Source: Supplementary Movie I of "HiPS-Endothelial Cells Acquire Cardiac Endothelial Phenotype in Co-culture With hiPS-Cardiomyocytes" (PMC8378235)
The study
The authors differentiate human induced pluripotent stem cells (lines HEL47.2 and HEL24.3) into cardiomyocytes (hiPS-CMs) and endothelial cells (hiPS-ECs), grow them alone or together for 48 h, and compare them, mainly by single-cell RNA sequencing and immunofluorescence.

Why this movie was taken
It is part of the basic description of the hiPS-CMs used in the study. It is a single-panel, transmitted-light movie of living cells. No fluorescent marker is described for it, so the yellow and blue tints should not be read as reporters. The file has 220 frames, of which about 134 are distinct, so some are repeats. No clock or scale bar is printed, and frame interval, magnification, cell line and culture age are not stated. The file has no descriptive caption; its identity is inferred from file order and the text. Whether this field is monoculture or co-culture is unsure. The paper does not identify the round, bright clumps.

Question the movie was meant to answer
What do living hiPS-CMs look like at high magnification, including any internal structure, and what movement, if any, do they show?

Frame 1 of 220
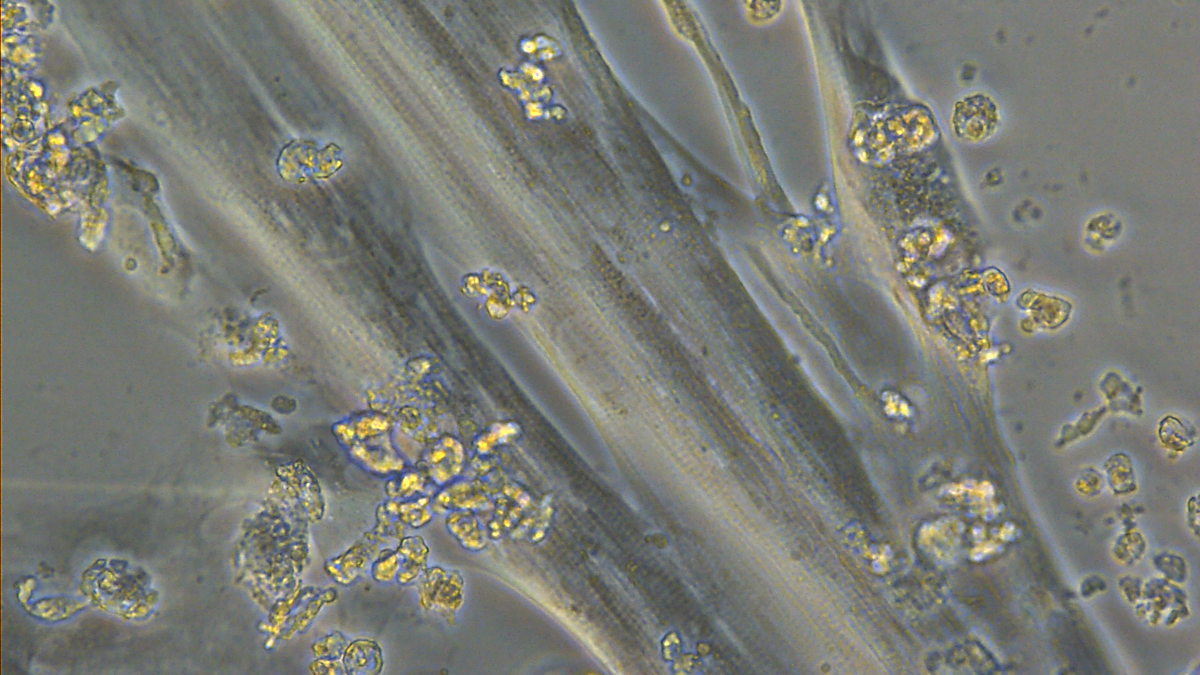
These hiPSC-derived cardiomyocytes have built long, parallel bundles of myofibrils, the contractile cables of heart muscle. Fine, regular cross-bands run across the broad central cells and are consistent with sarcomeres lined up in register between neighbouring myofibrils. Their contrast comes from differences in refractive index, probably between the dense myosin-rich A-bands and the lighter actin-rich I-bands, so they are seen without any label. Many hiPS-CMs stay rounded with disordered myofibrils, so such long, co-aligned cells suggest fairly advanced structural maturation.

In cardiomyocytes generally, an action potential admits calcium through L-type channels, the sarcoplasmic reticulum releases more, and calcium binding to troponin lets myosin pull on actin. Sarcomeres shorten along the fibre axis, then relax as calcium is pumped away. hiPS-CMs often fire spontaneously, and gap junctions can synchronise coupled cells.

The movie will test whether this machinery works: the bands should shift and draw closer along the fibres, then return. One still frame cannot tell rest from contraction. The thin, unstriated processes beside the bundle could belong to non-myocytes or to cardiomyocyte extensions. The refractile clumps on and around the cells are probably dead cells and debris; if attached, they should be carried passively by any beat.

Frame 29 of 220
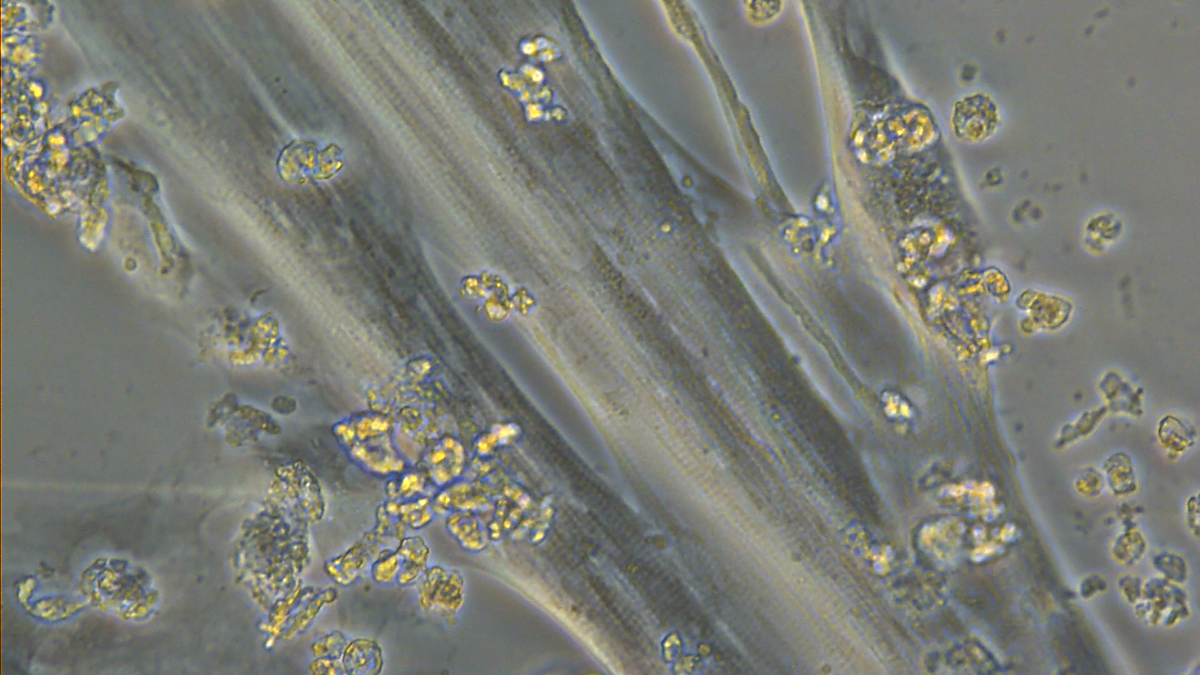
The cardiomyocytes show no beat over this interval, but they are not perfectly still at first. Clumps attached to them creep along the fibre axis by only about an eighth of a cross-band spacing, fastest in the first ten frames and then fading, while loose debris does not move. The cross-bands keep their spacing throughout. Such a small, shared, decaying creep is probably the last tail of relaxation after a beat that ended before the movie began, so the opening posture is close to rest and not mid-contraction.

In resting cardiomyocytes generally, SERCA and the sodium-calcium exchanger keep cytosolic calcium low, and tropomyosin blocks most myosin binding sites on actin, so the sarcomeres hold their length. The slow end of relaxation would fit the last cross-bridges detaching while elastic elements settle against viscous drag, although neither force nor calcium is recorded.

These cells are probably in a diastolic pause, waiting for a spontaneous or incoming action potential. With the frame interval unknown and many frames repeated, the length of this pause gives no beating rate.

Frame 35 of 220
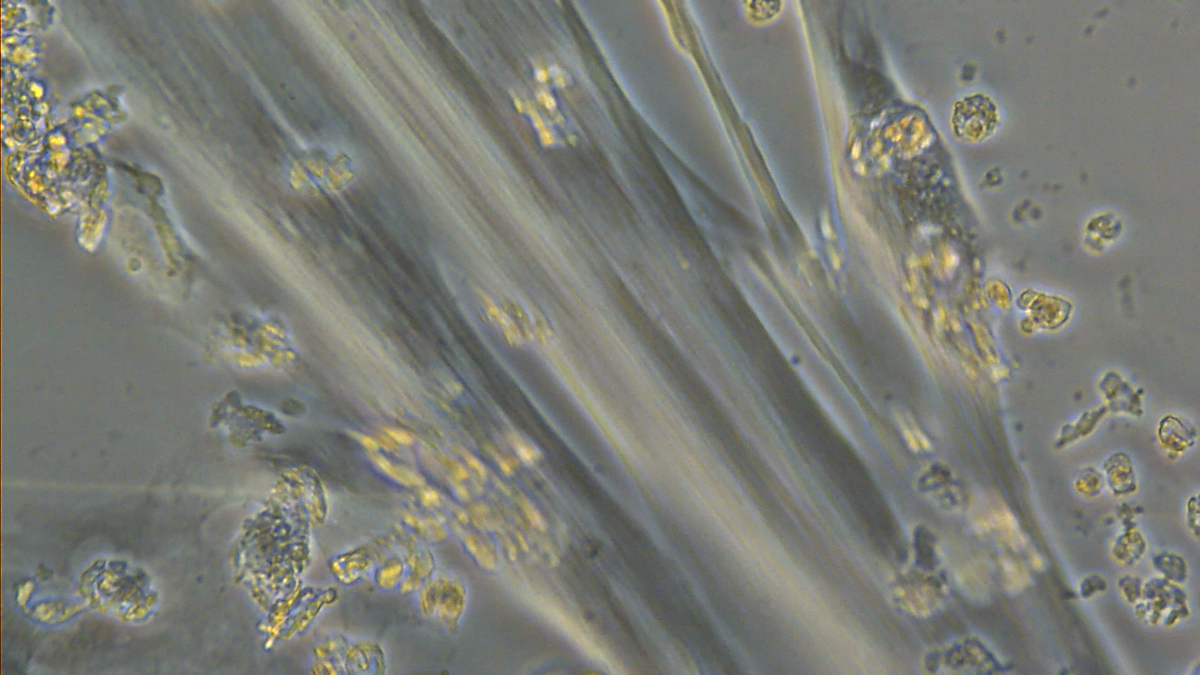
The cardiomyocytes now contract, so the stillness before was a pause between activations, not permanent quiescence. After holding still through frame 33, the bundle is caught moving fast by frame 35. Attached clumps are carried along the fibre axis while debris beside the bundle stays put, which rules out stage drift. The cross-bands are lost from view, most simply because motion during the exposure smears them out.

Neighbouring cells lurch together in the same direction, as expected if gap junctions or a shared trigger fire them nearly simultaneously, though mechanical coupling would also drag a passive neighbour. Because the visible segment slides toward one end, with larger shifts nearer that end, the strongest shortening probably lies beyond the field, and some sarcomeres here may even be pulled longer. The thin process beside the bundle looks straighter, as if tugged passively.

The sudden onset fits calcium-triggered cross-bridge cycling after an action potential, but neither calcium nor voltage is recorded.

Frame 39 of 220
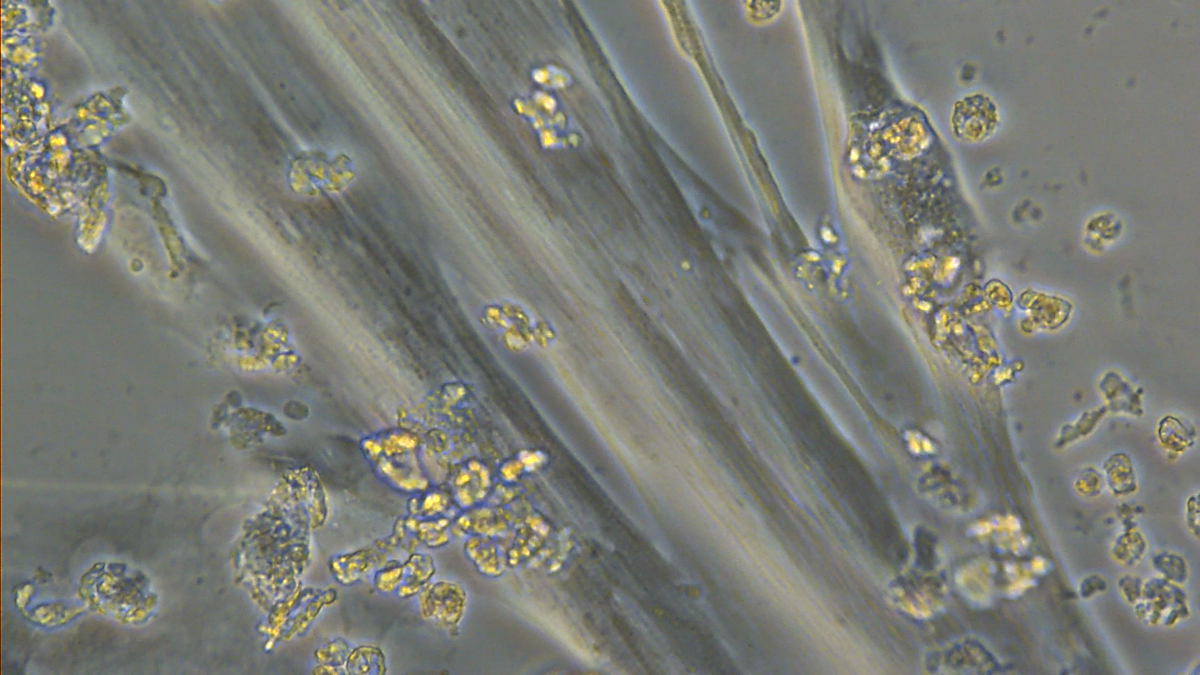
The cardiomyocytes have slowed almost to a stop near the turning point of the outward stroke, with the visible segment at its most stretched. Clumps riding on the bundle, smeared along the fibres a moment ago, are now sharp. Those nearest the trailing end lie about two cross-band spacings from rest, those nearest the leading end about six, while loose debris has not moved. The cells between them are therefore lengthened along the fibre axis by roughly 5%, so sarcomeres beyond the field are probably shortening hard enough to pull these longer.

Active force is presumably balanced here by the load of stretched neighbours, attachments and elastic proteins such as titin. In cardiac muscle generally, tension and shortening peak after the calcium transient has begun to decline, because cross-bridges detach with a delay. That would explain a slow phase at this point, although calcium is not recorded.

Frames 39 to 41 repeat one picture, so how long the cells hold this position is unknown. The cross-bands are too faint to show which sarcomeres lengthen and which resist.

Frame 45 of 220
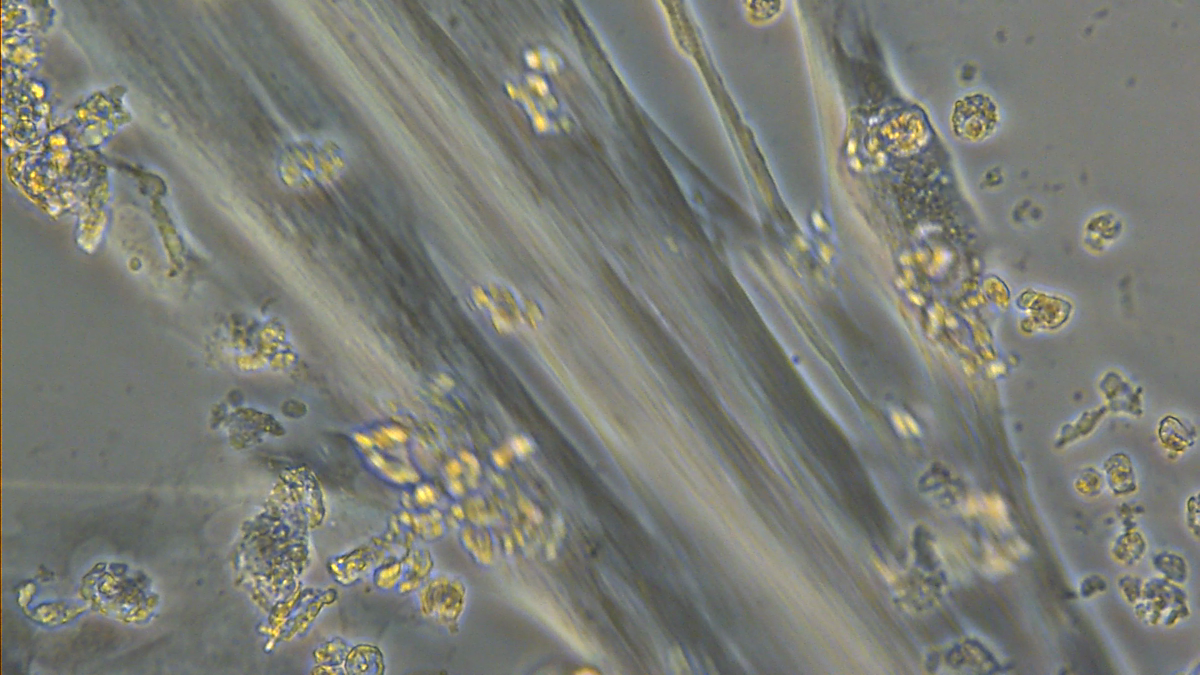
The cardiomyocytes are on the return stroke. Attached clumps have come back about a quarter of their outward shift by frame 42 and more than half by frame 45, where they are streaked along the fibres, while loose debris stays put. The step grows from one fresh picture to the next, so the return accelerates. The clumps nearest the leading end travel farthest back, so the stretched segment is shortening again. This supports the earlier reading of the slow phase as a turning point.

In cardiac muscle generally, SERCA and the sodium-calcium exchanger lower cytosolic calcium, it leaves troponin, and cross-bridges detach without being replaced. Isolated cardiac myofibrils lose force in a slow phase and then a fast one that begins when a few sarcomeres suddenly give (PMC7932984). An accelerating return would fit such a give in the strongly shortened cells outside the field, with elastic recoil from titin, the matrix and stretched neighbours taking over. Active shortening of these sarcomeres could add to it, and calcium is not recorded. The cells are still moving and still outward of their resting position.

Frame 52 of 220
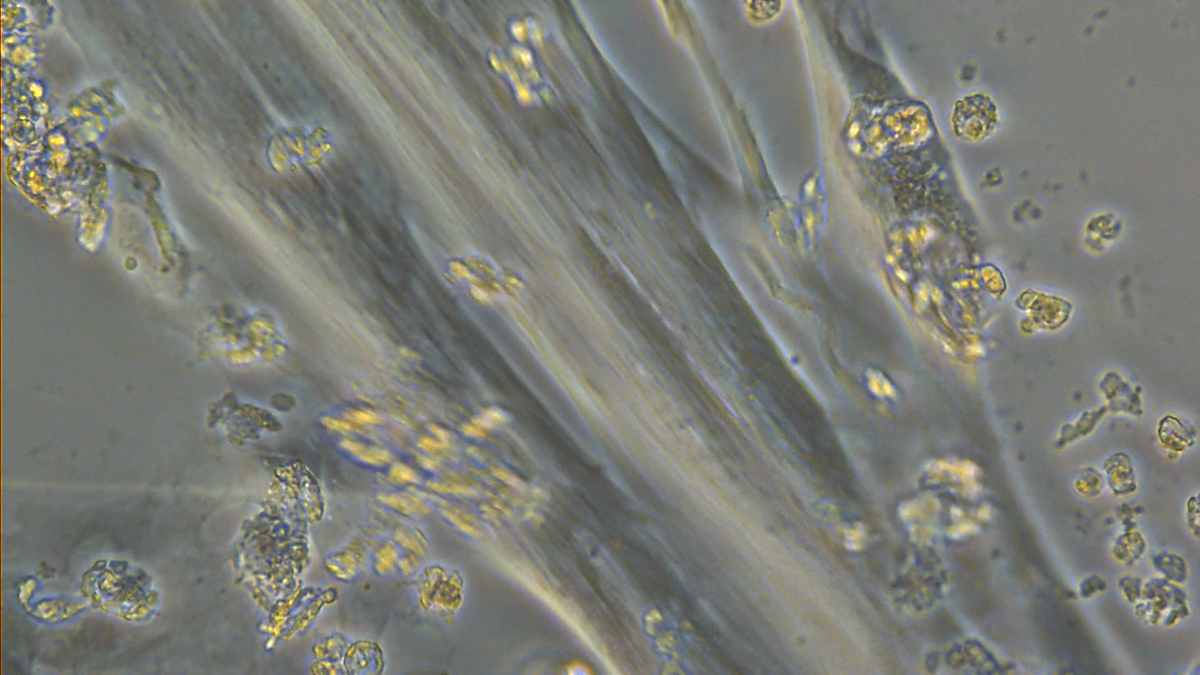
The cardiomyocytes carry the return stroke straight past their resting position. By frames 49-50 most attached clumps are back at or just beyond where they lay before the beat, and by frame 52 they lie about two to four cross-band spacings behind it, farthest near the end that led the outward stroke. The segment has thus gone from stretched to displaced the opposite way. Passive recoil in a small, heavily damped structure should stop at rest, so this stroke probably includes active shortening, by these sarcomeres, by cells toward the opposite end, or both.

Many clumps are sharp at frame 52, near this second turning point, but the large cluster along the bundle's other edge is still streaked. It had come back less than the others by frame 49, so that edge seems to trail its neighbours, perhaps through a different load, attachment or rate of calcium removal.

The thin process beside the bundle, straight through frame 50, is kinked by frame 52, more than it was at rest. It has probably gone slack as its attachment points moved closer together than their resting distance, which strengthens the view that it was pulled taut passively. Without calcium or voltage, the active and elastic shares cannot be separated.

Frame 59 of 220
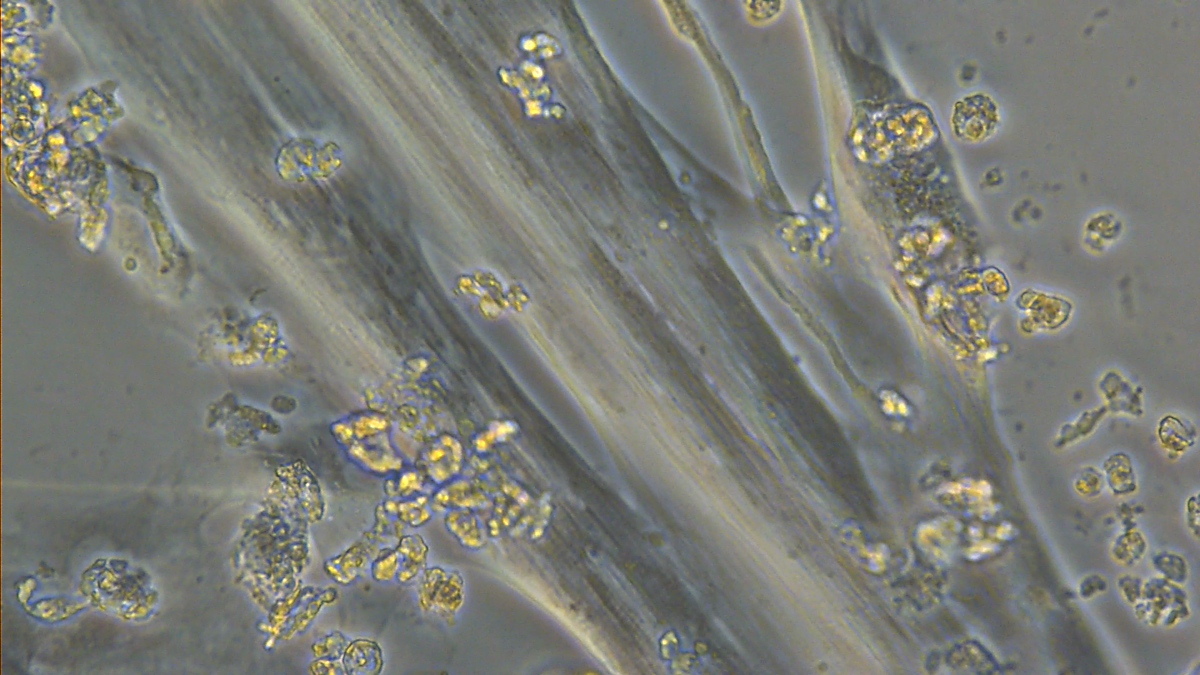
The cardiomyocytes lengthen again and return to their resting position, so this outward movement is probably the end of the first beat and not a second contraction. Attached clumps, still streaked at frames 56-57 about halfway back, are sharp by frame 59 and lie within half a cross-band spacing of where they were before the beat. Those that had been carried farthest back travel farthest, so the slightly shortened segment re-extends, while loose debris stays put.

The thin process regains its gently wavy resting shape and is not pulled taut as it was at frame 39, which also argues against a renewed outward pull.

The likely driver is fading cross-bridge force. In cardiac muscle generally, sarcomeres shortened below slack length are pushed back by titin and the cytoskeleton, and stretched neighbours pull them out. The beat as a whole thus runs outward past rest, backward past rest, then home, as if different parts of the bundle shorten in turn. Calcium and voltage are unrecorded, so the order of activation remains a guess.

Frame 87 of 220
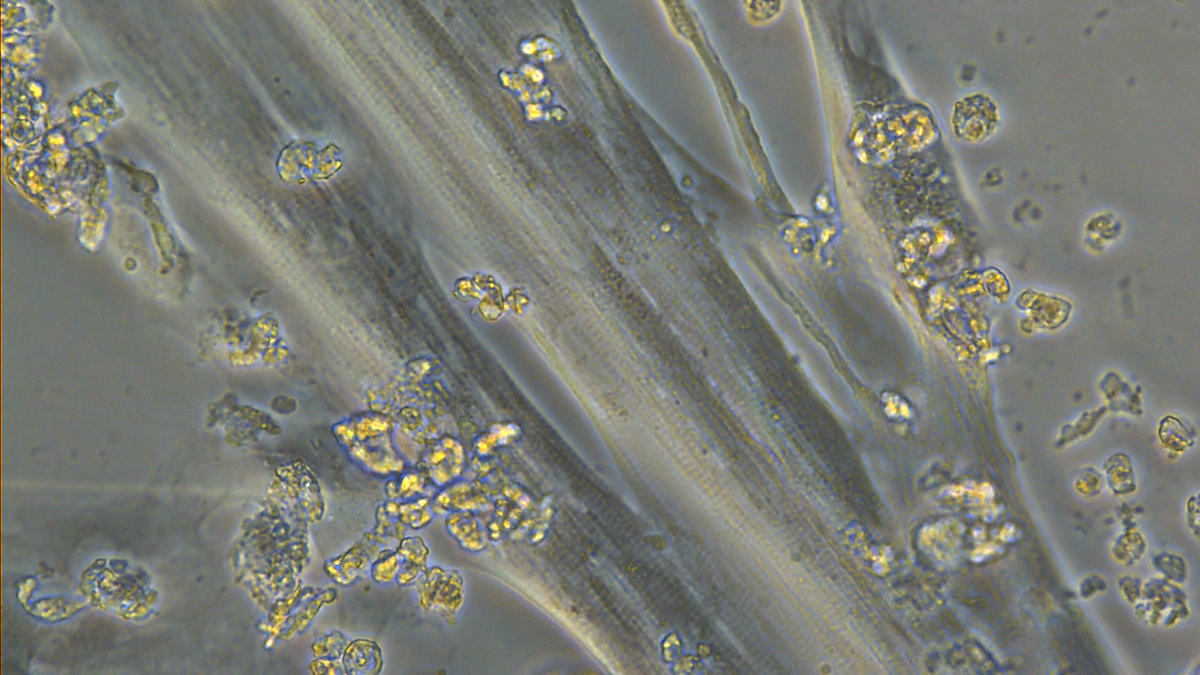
The cardiomyocytes settle into a second long pause, diastole. After frame 59 attached clumps creep outward by a last fraction of a cross-band spacing, by ever smaller steps: most of it is done by frame 62, and almost nothing remains after about frame 70. Through frame 87 they then stay within a small fraction of a band of where they lay before the beat, except for one clump that has settled slightly elsewhere and is probably only loosely attached.

A fast return followed by a slow, decaying tail is what a damped elastic structure does as its restoring force fades. The last cross-bridges detaching could add to it. The opening frames showed a similar small creep, which supports reading them as the tail of an earlier, unseen beat.

The bands reappear in register across neighbouring myofibrils with the same spacing as before, so the sarcomere lattice survives the movement intact and returns to its resting length. In resting cardiac muscle, low cytosolic calcium lets tropomyosin block myosin binding; that probably holds here, though calcium is unrecorded.

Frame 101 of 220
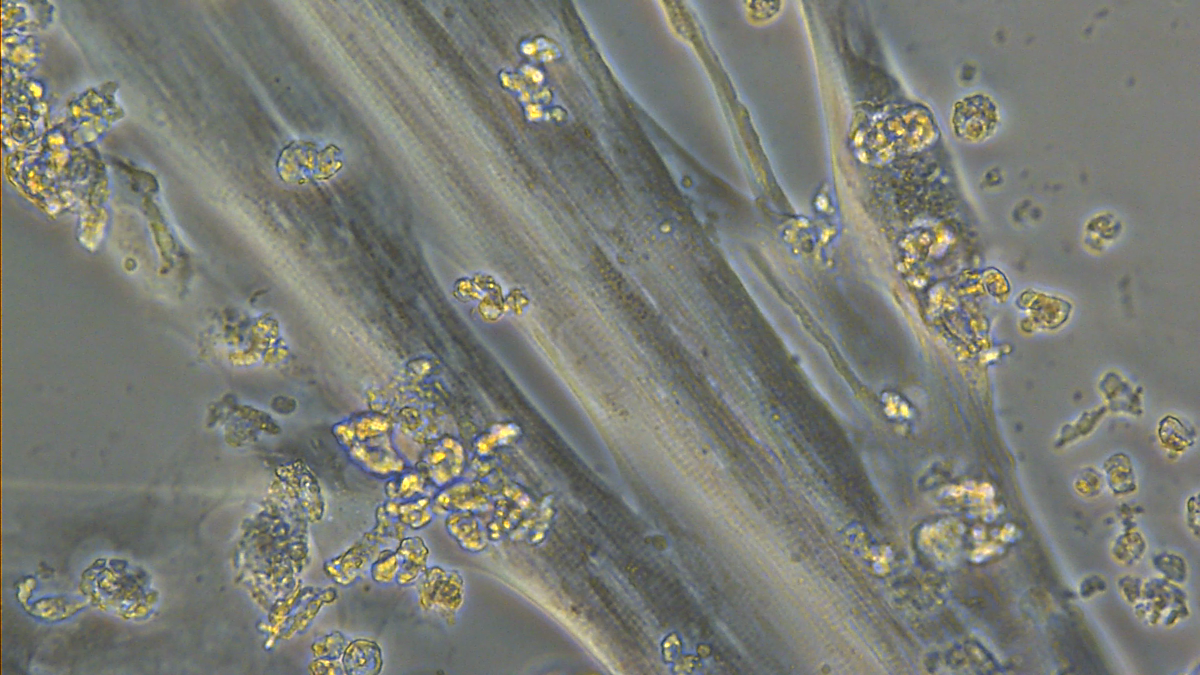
The cardiomyocytes stay at rest, with no visible twitch and practically no creep. From frame 87 to 101 the cross-bands keep their places along the myofibrils, attached clumps do not shift by more than a small fraction of a band, and the thin process beside the bundle keeps its shape. Nearly all clumps lie where they did before the first beat, so this is diastole and not a held contraction. The pause has also outlasted the whole movement episode of frames 35-63, although repeated frames make these durations approximate.

Quiet sarcomeres need not mean a quiet membrane. In spontaneously active hiPS-CMs generally, weak inward-rectifier potassium current leaves the resting potential unstable, and HCN current and sodium-calcium exchange can slowly depolarise the cell until it fires. Such a build-up would produce no movement before threshold, so it could be under way here unseen. The cells could equally be waiting for an impulse from neighbours outside the field; without voltage or calcium recordings, the two cannot be told apart.

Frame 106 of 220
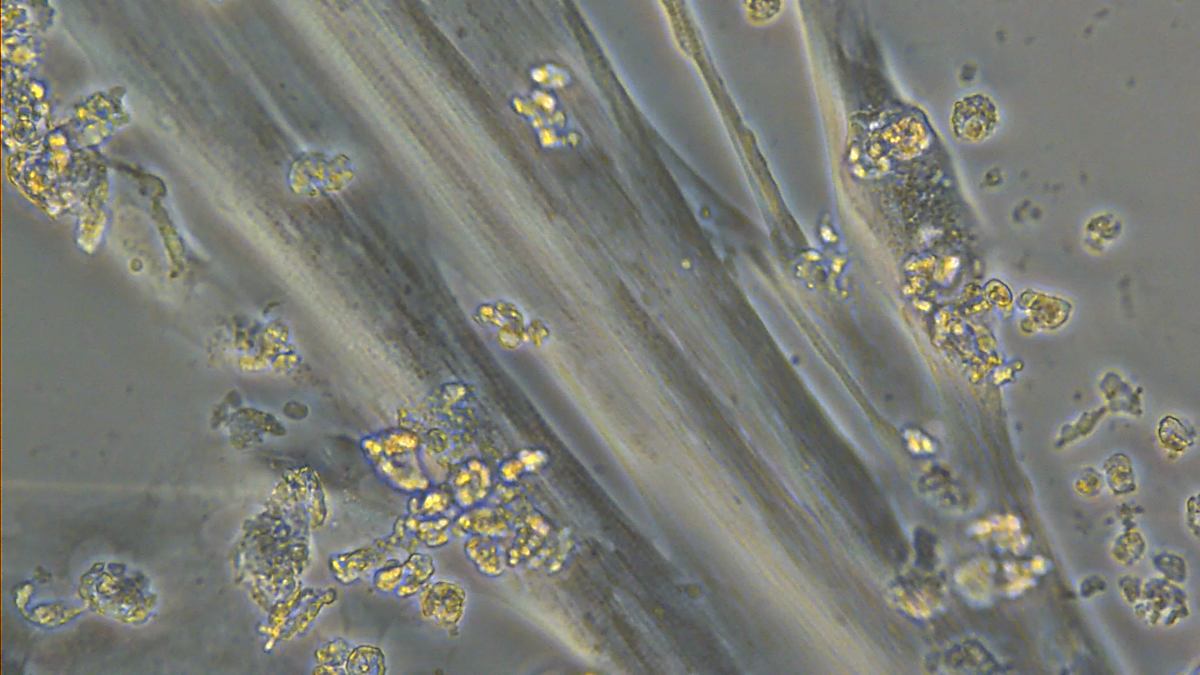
The cardiomyocytes fire again after their long pause, so this rest was diastole between repeated, probably spontaneous beats. Between frames 101 and 103 the bundle goes from stillness to fast sliding, streaking its attached clumps. By frame 106 the clumps are sharp again, having moved along the fibres together across neighbouring cells, while loose debris stays put.

The shift grows from about two cross-band spacings near the trailing end to about six among the clumps nearest the leading end, and the slack thin process is drawn straight. These values closely match those at frame 39, so the segment is again stretched by roughly 5%, and the first stroke from rest is stereotyped. Stronger shortening beyond the field probably stretches these sarcomeres, even if their own cross-bridges are active. A pattern this repeatable points to a fixed difference along the bundle, in strength, attachment or activation time, more than to chance.

The cross-bands remain hard to resolve, perhaps because of residual motion or cells bulging out of focus. Neither shows loss of sarcomeres, and calcium and voltage remain unrecorded.

